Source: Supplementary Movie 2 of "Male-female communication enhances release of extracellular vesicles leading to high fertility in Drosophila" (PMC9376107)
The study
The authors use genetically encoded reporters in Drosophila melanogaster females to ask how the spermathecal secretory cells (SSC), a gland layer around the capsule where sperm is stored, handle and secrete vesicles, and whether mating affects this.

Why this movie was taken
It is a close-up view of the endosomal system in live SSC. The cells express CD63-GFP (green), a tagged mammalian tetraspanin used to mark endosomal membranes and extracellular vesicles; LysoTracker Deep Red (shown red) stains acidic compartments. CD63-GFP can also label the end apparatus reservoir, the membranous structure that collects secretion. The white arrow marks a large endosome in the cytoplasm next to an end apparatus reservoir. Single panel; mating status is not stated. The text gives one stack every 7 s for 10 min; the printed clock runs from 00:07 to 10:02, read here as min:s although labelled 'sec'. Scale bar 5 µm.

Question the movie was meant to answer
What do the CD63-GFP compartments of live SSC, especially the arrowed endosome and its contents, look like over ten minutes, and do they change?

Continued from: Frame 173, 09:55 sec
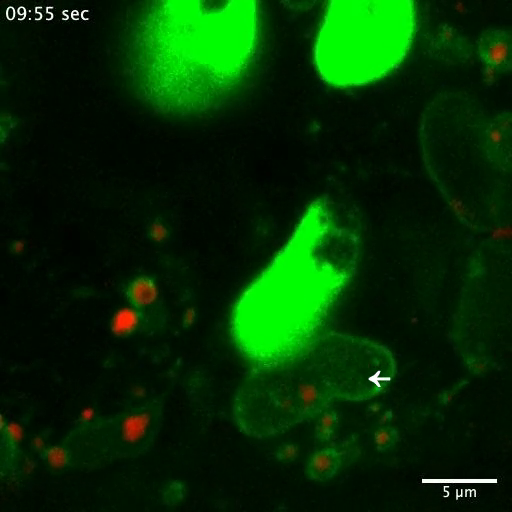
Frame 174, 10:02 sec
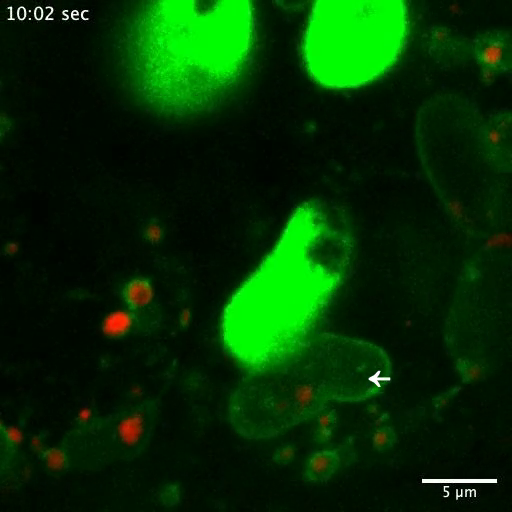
A new jolt ends the calm of the last two minutes: compartments that had been moving about 0.01 µm per image now shift together, and nothing suggests secretion. The reservoirs move furthest. The adjoining one shifts by about 0.6 µm, its near edge by up to 1 µm, and the distant pair by about 0.4 and 0.7 µm. The arrowed endosome and several acidic bodies move only about 0.2 to 0.5 µm, and the compartments docked at the indentation about 0.1 to 0.2 µm. The reservoirs may be carried by their canals and the capsule cuticle, but slanted reservoirs cut at a new depth would also appear to slide, and the adjoining one's broader tip fits that.

The reservoir moves further than the endosome it presses against, which favours contact between separate structures over fusion. The endosome stays closed, with its indentation, main acidic spot and steady CD63 punctum intact. Its other CD63 spots change position and clarity and cannot be matched across seven seconds, as throughout the movie. As a replay, this adds no independent evidence.

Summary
Spermathecal secretory cells keep CD63 membrane in endosomes of many sizes, beside the extracellular end-apparatus reservoirs that collect secretion. The arrowed endosome stays closed against its reservoir from 00:00 to 10:02, yet its contents are restless: CD63-rich clumps and puncta change place or shape in most seven-second images. A tuft at the wall away from the arrow writhes from about 01:10, breaks into several lumen puncta from about 03:30, and these thin out after 06:11; patches still come and go at the far wall later. One punctum beside a second acidic spot stays put from about 04:40. The endosome appears about 1 µm longer and slimmer at the end, through slight reshaping or a changed cross-section.

Acidity is concentrated in discrete bodies within or against endosomes, and LysoTracker rises in most of them over the first five minutes. One acidic body left of the endosome jumps about 1.6 µm between 04:26 and 04:33, reaches about 3 µm by 05:08, then stops.

The tissue jolts repeatedly by about 0.1 to 0.3 µm, with two large swings at 02:27 and 07:28 that recoil within seven seconds without CD63-rich residue. It is nearly still from 07:42 until a last jolt at 10:02. Muscle activity could cause this, but so could the preparation. The adjoining reservoir's brightening and the replacement of many profiles probably reflect depth drift, not secretion. The movie replays, so the second pass is not independent evidence.

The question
Largely answered for the arrowed endosome. It is about 10 µm long, with a closed CD63 membrane, an indentation, local acidic spots and CD63 puncta in actual motion. Successive images from 04:19 to 05:22 show this best: most puncta cannot be found again within 0.4 µm after seven seconds, while the steady punctum and docked compartments can. The motion continues after 07:42, when the tissue barely moves, so focus jitter is not the explanation. Intraluminal vesicle clusters, some free and some tethered, are the likeliest identity, although infolded membrane remains possible for the wall tuft. No budding, fusion or release is resolved, and reservoir glare hides much of the contact, so brief exchange is not excluded. The movie cannot address mating effects.

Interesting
1. Mobile and steady CD63 contents share one lumen. Free vesicles should diffuse this far without motors, so the steady punctum, about 0.5 µm from an acidic spot, is the one that needs an anchor. I am confident of the contrast, not of its cause. Sub-second imaging of single puncta would separate diffusion from tethering, and electron microscopy would show vesicles or folds.

2. LysoTracker rises in most acidic bodies together while the large lumens stay unstained. Dye loading, acidification or a shared depth change could each do this. A ratiometric pH sensor with a lysosomal membrane marker, imaged in volume, would decide.

3. The travelling acidic body makes most of its run in a few images and ends inside the outline of a large, faint CD63 compartment. I am confident it moved, but not whether within the lumen or along its surface. Fast volumetric imaging would locate it; microtubule or actin disruption would test for cytoskeletal transport.

4. A small acidic endosome beyond the arrow carries a thin CD63 tail from the start, which stretches from about 3 to over 4 µm by 07:21 without a clear break. It may be a recycling tubule. Rab11 or retromer markers, with photobleaching of the tail to test continuity, would help.

